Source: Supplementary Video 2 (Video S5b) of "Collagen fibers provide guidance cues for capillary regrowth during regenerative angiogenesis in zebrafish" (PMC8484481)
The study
The authors ask what collagen in the extracellular matrix does in blood vessel growth, mainly in regenerating zebrafish tail fins, and add a cell culture test of endothelial cell migration on different substrates.

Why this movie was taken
It is one of three scratch-wound movies (collagen I-coated, collagen IV-coated and non-coated wells). Human umbilical vein endothelial cells (HUVEC) were plated at 35,000 per well in a 96-well plate, here coated with collagen IV, and grown overnight to confluence. A wound-making tool scraped away a strip of cells; wells were washed and given fresh medium. The movie is a single greyscale panel with no fluorescent marker; the cell-free band across the middle is the scratch. An IncuCyte imaging incubator took one image per hour; the printed clock runs from 0 h to 19 h. No scale is given.

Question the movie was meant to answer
How do endothelial cells on collagen IV behave after a scratch, and does the cell-free area change over time?

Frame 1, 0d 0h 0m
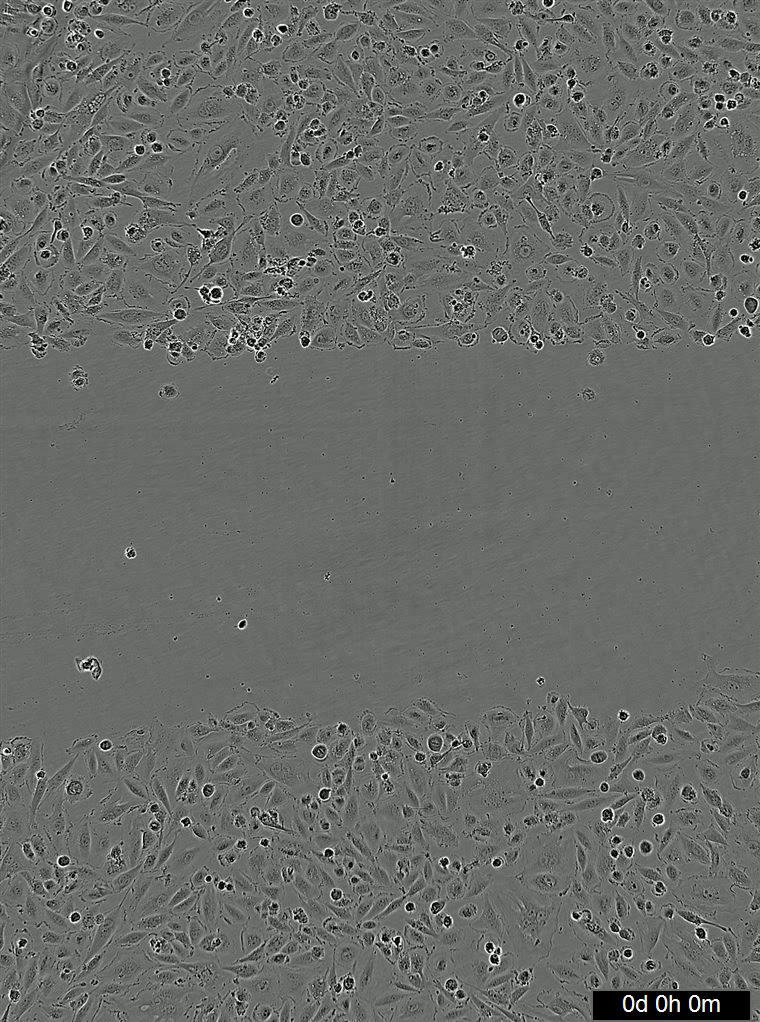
Two sheets of human umbilical vein endothelial cells face each other across a freshly scraped strip, and neither has visibly begun to close it. In a vessel these cells line the lumen, joined by VE-cadherin junctions and anchored through integrins to a basement membrane rich in collagen IV, the presumed coating here. In other endothelial wound assays, losing neighbours on one side releases edge cells from contact inhibition. Rac-driven actin polymerisation then pushes out lamellipodia, new integrin adhesions give traction, and junctions pull follower cells along. The experiment asks how well this collagen supports that advance; division could also help fill the space, and scraping may have altered the coating.

At time zero the cells are mostly spread, polygonal to spindle-shaped, with visible nuclei. Many show ragged borders and narrow gaps between neighbours, so the layer is dense but not a tightly sealed cobblestone, perhaps partly retracted by scraping and washing. One margin is cut nearly straight and carries clumps of rounded, granular cells, probably damaged or loosened by the tool; broad lamellipodia are not evident there. The opposite margin is more uneven, with a few spread cells jutting out. Only isolated rounded cells and fragments remain between them, so later occupation should come mainly from the two sheets.

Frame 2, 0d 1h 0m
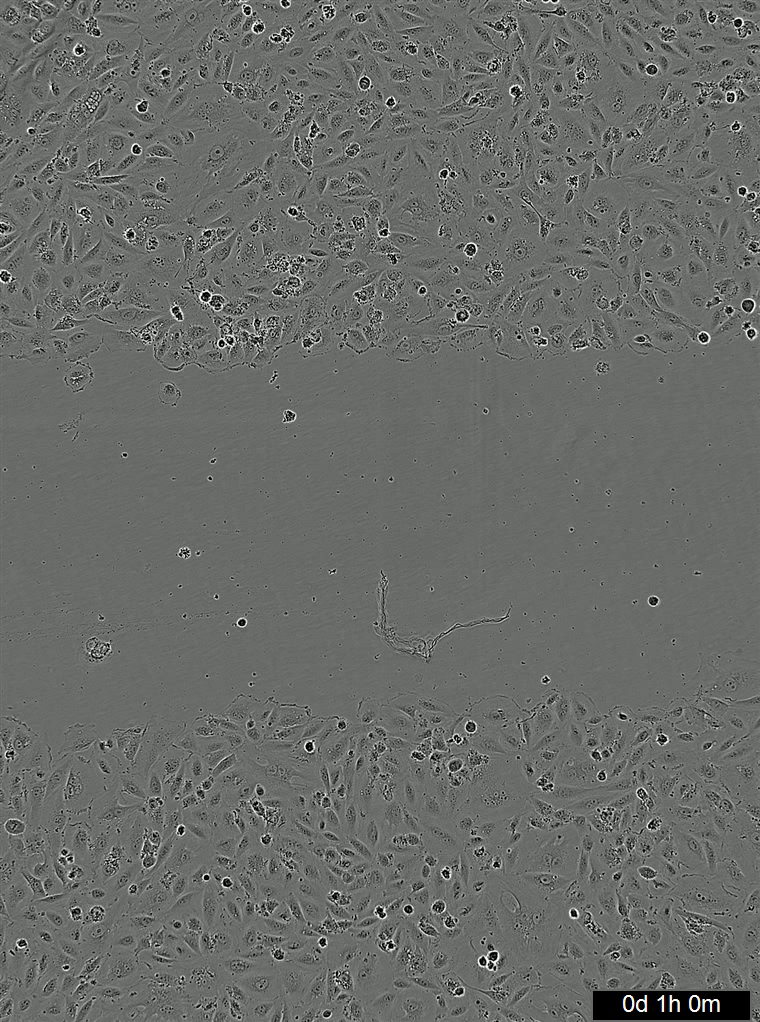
The edge cells have begun to respond, mostly by spreading rather than travelling. On both margins they now push thin, curved lamellipodia onto the bare surface, giving scalloped fronts that have moved forward by less than a cell length. One hour is enough for actin-driven protrusion and new integrin adhesions, but division could add little this soon.

Isolated cells in the scratch that were compact at time zero have flattened, with a ruffled rim all round. The scraped surface therefore still supports adhesion, though collagen IV itself or proteins adsorbed from the medium could be responsible. Spread on all sides, these cells show no clear front.

Behind the margins many ragged borders have smoothed and narrow gaps have filled, supporting the idea of temporary retraction after scraping and washing. The clumped stretch of the straighter margin now carries one of the broadest lamellae, so at least some cells there are viable, contrary to my earlier emphasis on damage.

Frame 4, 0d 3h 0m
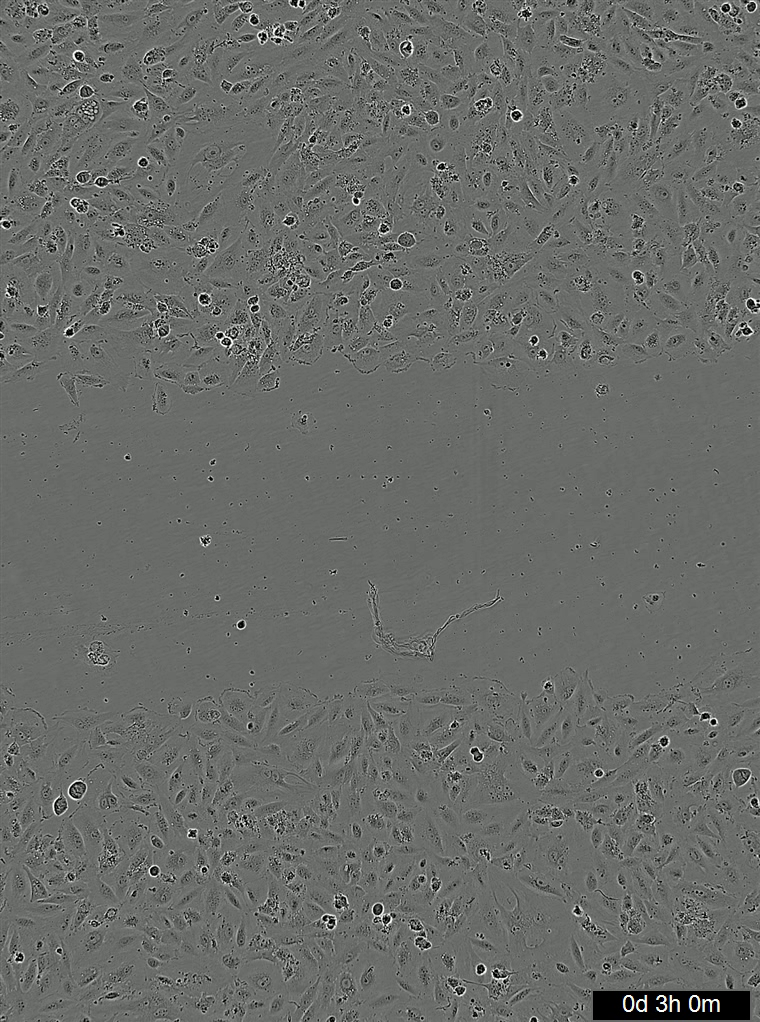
Both sheets are now moving as well as spreading. Their fronts have gained roughly another half to one cell length in two hours, narrowing the cell-free strip modestly. The straighter margin advances unevenly: around its clumped stretch, the broad shared lamella has given way to individually outlined leading cells, some partly separated by gaps. Edge cells are probably pulling forward faster than their junctions and followers can keep pace, a looser advance than a tight epithelial sheet. Across the scratch, the opposite front stays more continuous, with several leading cells lying along the edge.

Near the straighter margin, two detached cells with all-round ruffles have become angular or elongated, suggesting that actin protrusion is becoming concentrated at fewer sites. Farther out, compact cells have flattened with thin rims, so new adhesions are still forming on the scraped surface.

Large, smooth rounded cells within the sheets may be entering mitosis, but loosely attached or dying cells could look similar; division is not needed to explain this advance.

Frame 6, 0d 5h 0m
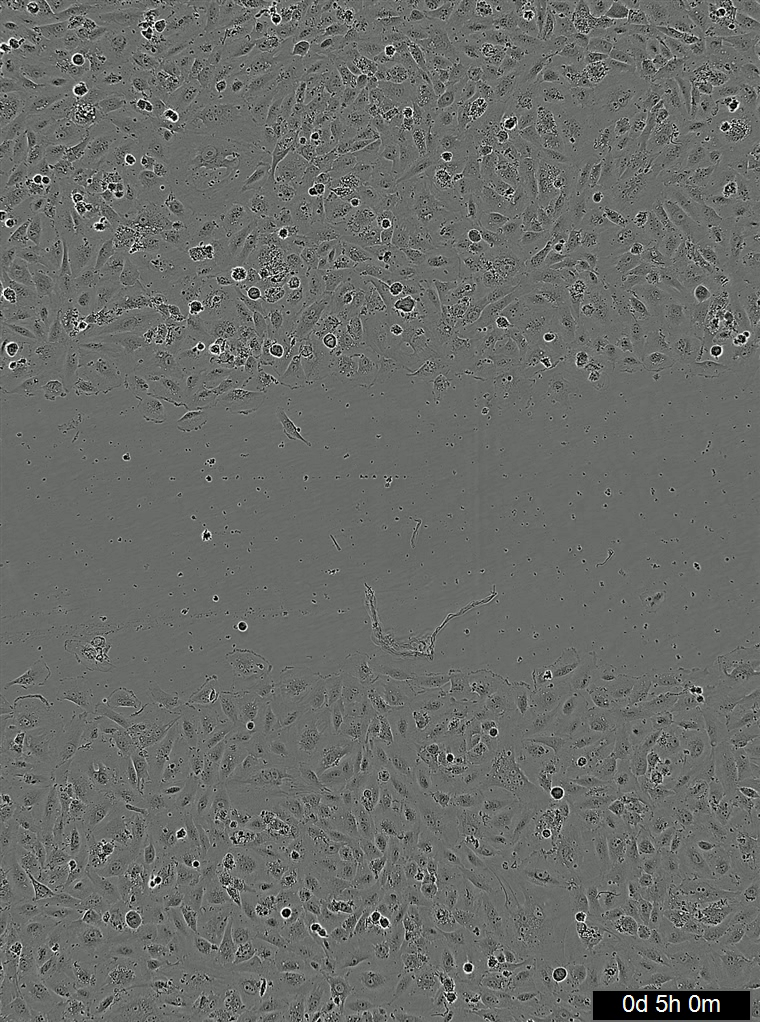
The edge cells are now polarising toward the open space, and both fronts advance by roughly another half to one cell length. Several leaders of the straighter margin sit slightly ahead of their neighbours and carry a crescent-shaped ruffled rim on the bare side, so protrusion is biased forward. Rac activity is probably highest at that free edge, while contact with followers suppresses it behind, as shown for neural crest cells (PMC2913244). On the opposite margin, one cell has pushed ahead with a broad lamella, leaving a less even line.

An isolated cell beyond the straighter margin changed from compact with an all-round rim to a slender spindle between hours 4 and 5, with little net travel. Elongation therefore does not require neighbours, although their contact may help orient it. Another, near the opposite sheet, has mainly widened its thin rim in place while carrying a tight cluster of rounded bodies on or beside it.

The large, smooth rounded pair in the opposite sheet did not last. By hour 4 one had become a ruffled, granular body with dark lumps, and by hour 5 only granular material lies among spread cells there. Blebbing after division and death could both look like this; no daughters can be traced.

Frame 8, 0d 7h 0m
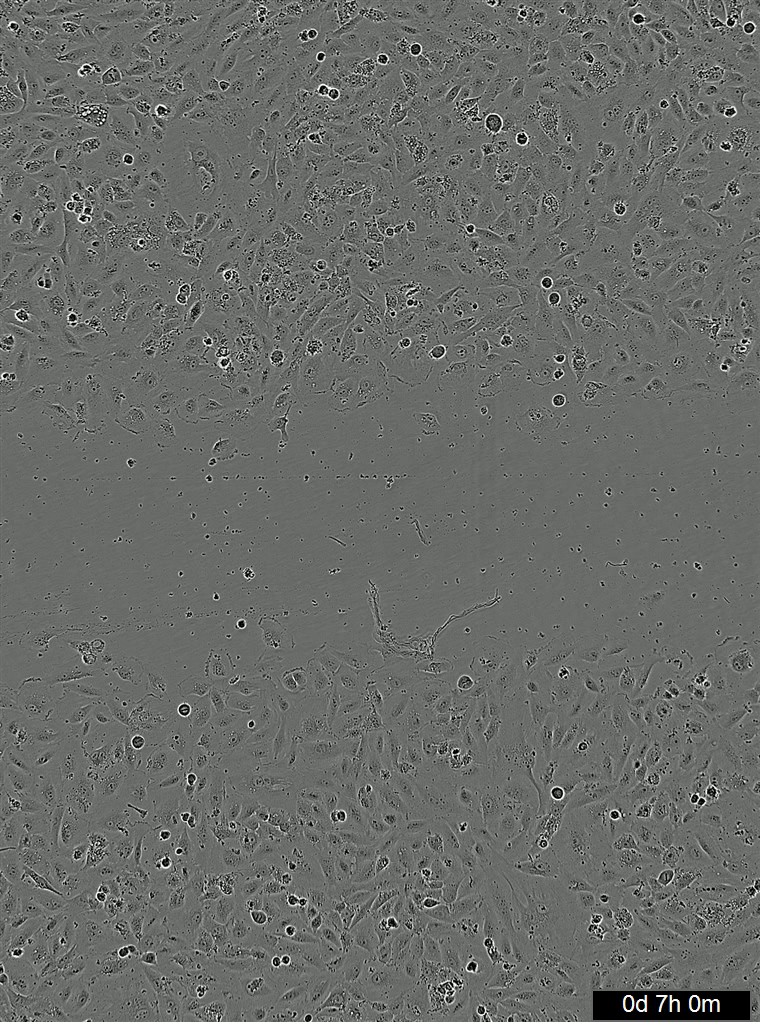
The two fronts keep closing the strip at about the earlier pace, each gaining roughly half a cell length to one, and cells are now also dividing. Just behind the opposite front, a spread cell has rounded and is cut by a straight plane into two equal halves, a cell in cytokinesis. Deep in the straighter-edged sheet, a cell that was smooth and round at hour 6 is now two dark lobes, probably another division. Division adds cells, but it is not needed to explain this advance.

Beyond the straighter margin, one leader has moved about a cell length obliquely into the bare space, its ruffled rim leading and a gap opening behind it. Traction at its front has probably outcompeted the cadherin junctions at its rear, so cells can migrate without being towed.

The isolated spindle cell shows that protrusion alone is not travel: it sent a long, thin process outward by hour 6, withdrew it by hour 7 and stayed nearly in place as the sheet reached it. That protrusion probably lacked stable adhesions.

Near the opposite sheet, the cell with the cluster of rounded bodies has lost most of its wide rim as the front comes up to it. The bodies were there before, so they do not mark a new division.

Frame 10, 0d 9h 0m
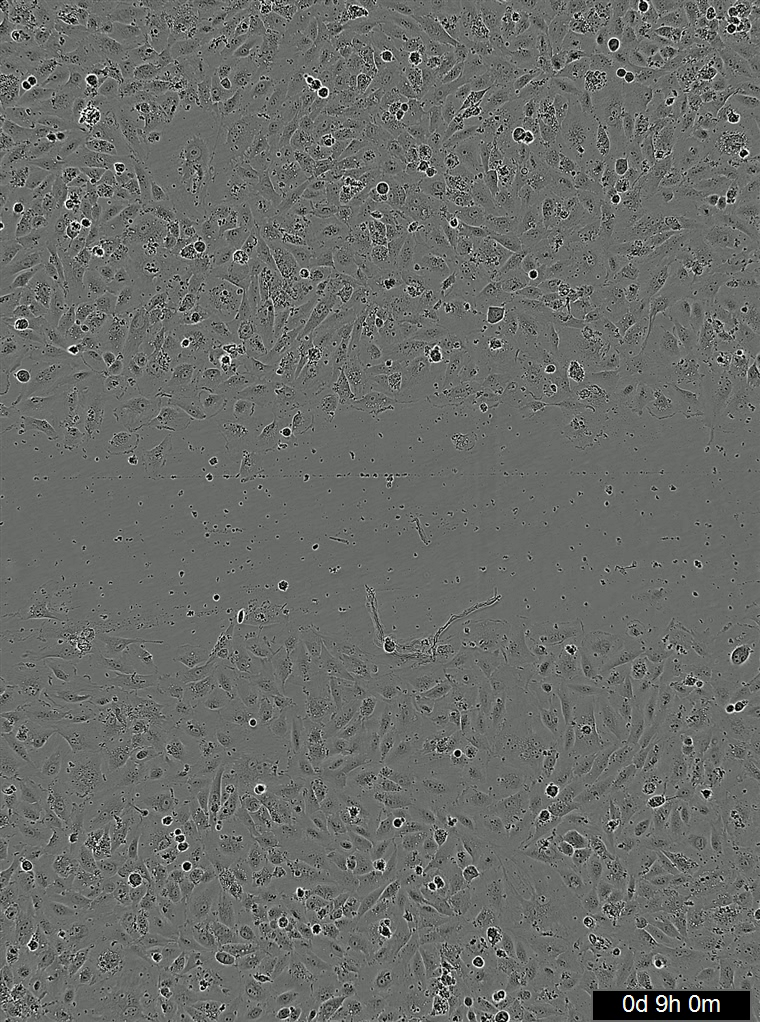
Both sheets are still closing the strip, by roughly another half to one cell length each, but cells with few or no visible neighbours are now clearly migrating as well. The oblique leader beyond the straighter margin keeps its heading through hours 8 and 9, with its ruffled rim ahead. Farther along that side, two other isolated spread cells also shift sideways the same way, one of them mostly along the gap, whereas a spread cell close to the oblique leader moves almost straight outward. Polarity therefore seems to persist without follower contact, probably through Rac-driven protrusion coupled to integrin adhesion turnover, but the sideways bias is not shared by every cell and is unexplained. Because sideways travel closes no gap, cell speed exceeds the rate of closure.

Behind the opposite front, the cleaved cell has become two flattened cells side by side by hour 8, with a straight boundary between them, and by hour 9 they are hard to tell from their neighbours. The two lobes deep in the straighter-edged sheet likewise flattened into adjacent cells. New cells thus respread within an hour or two and rejoin the sheet.

The former spindle cell appears shorter and remains near the advancing edge, as if being absorbed into it. On the opposite side, a spread cell has become angular and moved outward, while the old cluster of rounded bodies persists unchanged, more like dead or loosely attached cells than daughters.

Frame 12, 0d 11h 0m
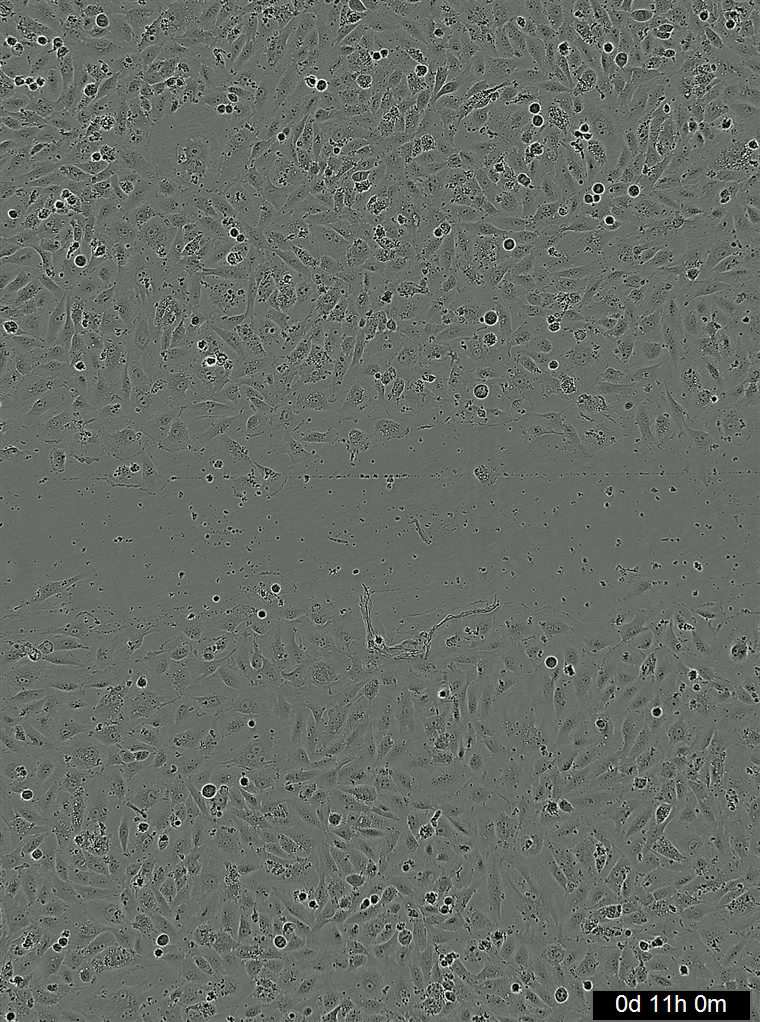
The two sheets are still narrowing the strip, each by roughly another half to one cell length, with a loose fringe of cells leading the straighter margin. Several of these leaders have reached a row of particles inside the scratch, and some lamellae now extend across it. This row therefore does not stop them, and adhesion and protrusion continue beyond it. One isolated spread cell has kept moving obliquely outward through both hours, further supporting polarity that persists without followers. Behind the leaders, more spread cells now occupy the formerly sparse zone, so followers are probably being drawn in or spreading into it.

Along the opposite margin, the angular outlier has stretched into a long spindle angled into the gap and its body has moved slightly outward, suggesting a front-to-rear axis has formed.

Deep in the straighter-edged sheet, one exceptionally flattened cell stays almost in place while its neighbours rearrange. It may be senescent, or simply firmly adherent.

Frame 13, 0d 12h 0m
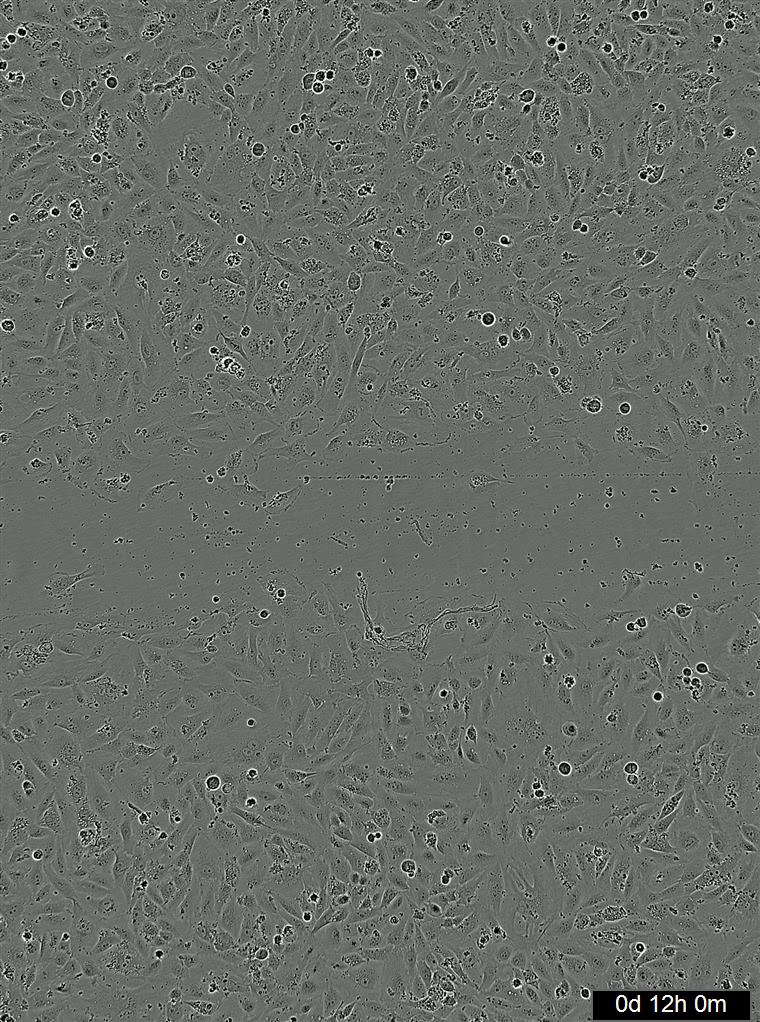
Leading endothelial cells from the straighter margin are now carrying their bodies, not just their lamellae, past the row of particles. Two leaders that were on the row at hour 11 lie beyond it, about half a cell length farther out, while another has stayed almost in place beside it. Forward protrusion is therefore being followed by translocation of the cell body, which probably requires actomyosin contraction and release of rear adhesions, and some cells complete this step sooner than others.

Along the opposite margin, the spindle-shaped outlier has inched outward but become broader and angular, with several processes. This weakens my suggestion of a settled front-to-rear axis; its protrusions may be competing for direction. Another outlier has changed from thin and flat to compact and angular, probably by contracting or losing adhesions.

Deep in the straighter-edged sheet, the very flat cell still holds its place. A large, smooth rounded cell has appeared near it, possibly entering mitosis, though detachment remains possible.

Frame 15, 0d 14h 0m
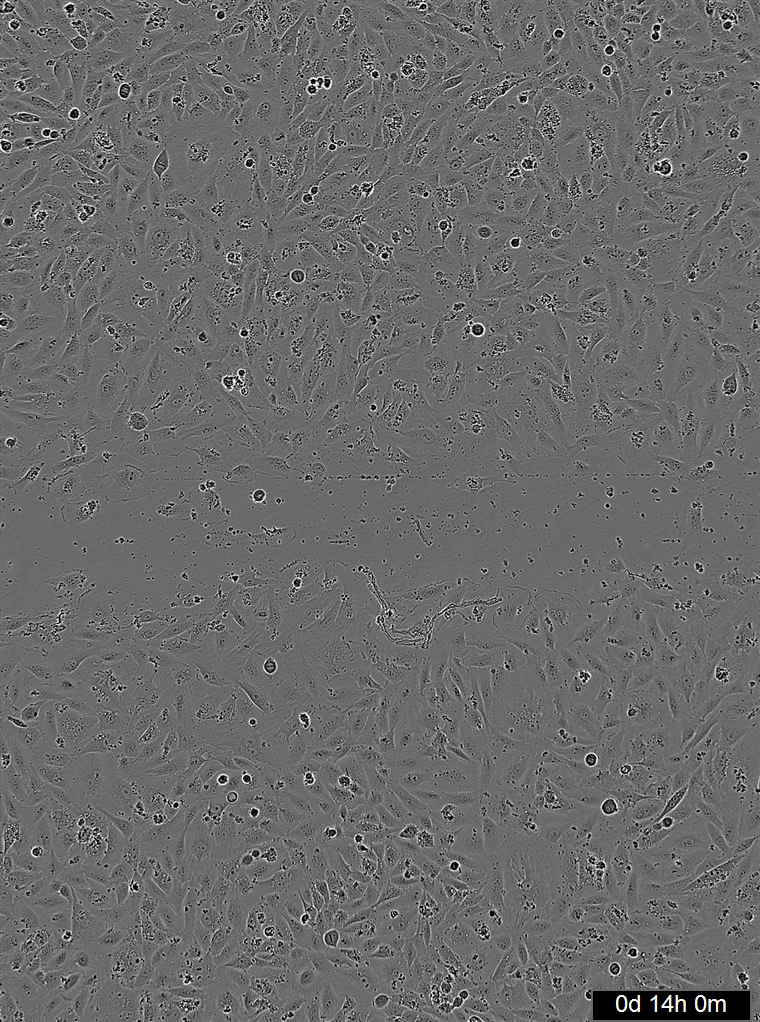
Both endothelial sheets are still closing the strip, by roughly half to one cell length each, and the opposite front is now becoming broader. Near the curled debris, edge cells have pushed wide, curved lamellae forward, and one cell has stretched into the space between the debris's arms. The debris is therefore not blocking advance there.

Also on that side, the multi-processed outlier lengthened by hour 13, then broadened again with almost no net travel while the sheet approached. This supports competing protrusions: without one dominant Rac-rich front, traction probably largely cancels.

Beyond the straighter margin, a leader appears to have moved obliquely outward and flattened into a strip along the gap, while the cell beside the particle row has hardly moved.

Deep in that sheet, the very flat cell remains in place. Nearby, a spread cell has contracted into a sharply outlined spindle, perhaps rounding for mitosis or losing adhesion. The smooth rounded cell there now looks smaller, with no clear daughter pair, so mitosis is unconfirmed.

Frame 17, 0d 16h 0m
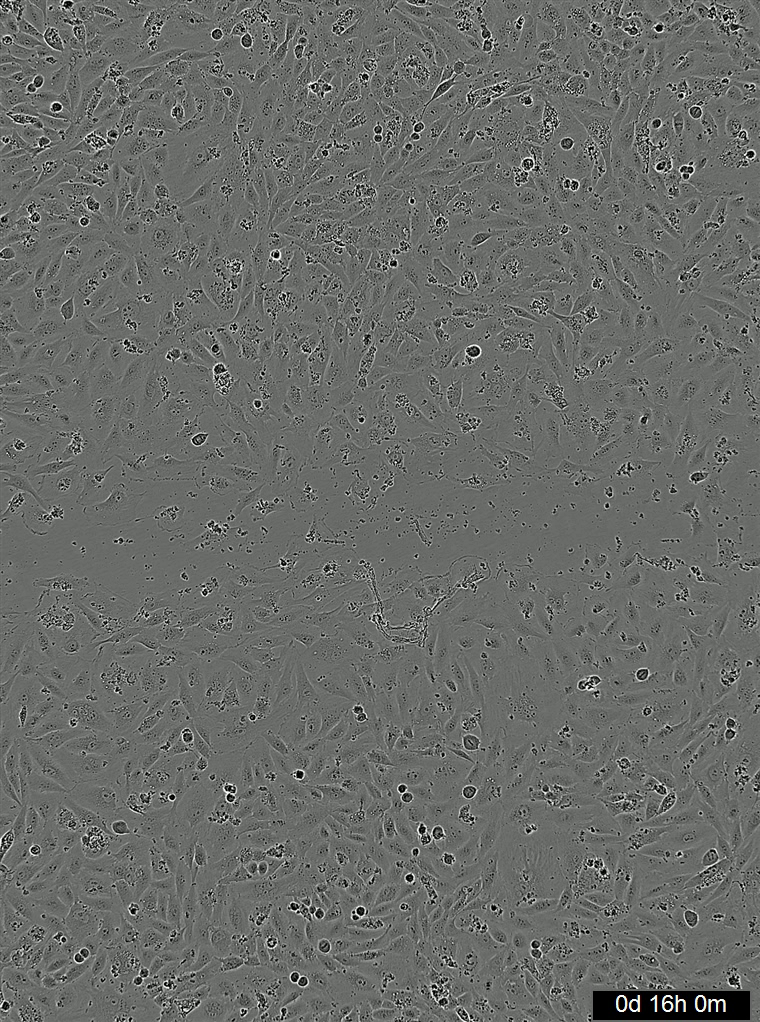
The endothelial sheets keep narrowing the scratch, each by roughly half to one cell length, and edge cells now appear to rearrange material lying in their path. The row of particles that the straighter front was crossing has become broken and much less distinct where cells occupy it. They have probably swept particles along their surfaces or pulled them from the substrate; uptake is possible but unproven.

Across the gap, the outer arm of the curled debris swings toward the bare space as cells spread around it, and a thin lamella now curves past its tip. Adhesive traction or pushing could explain this, further supporting that debris is no barrier. Elsewhere on that front, several cells are long and aligned with the edge, so forward protrusion is not uniform.

Deep in this sheet, division probably continues: a cell that had rounded by hour 14 is two touching lobes at hour 15, and no rounded pair remains at hour 16, although a granular neighbour hides where the daughters spread. Another rounded cell, nearer the front, carried a bright bar across its middle at hour 14 and is gone by hour 15, replaced by an angular cell with a rounded end. That also fits mitosis, but its daughters cannot be identified.

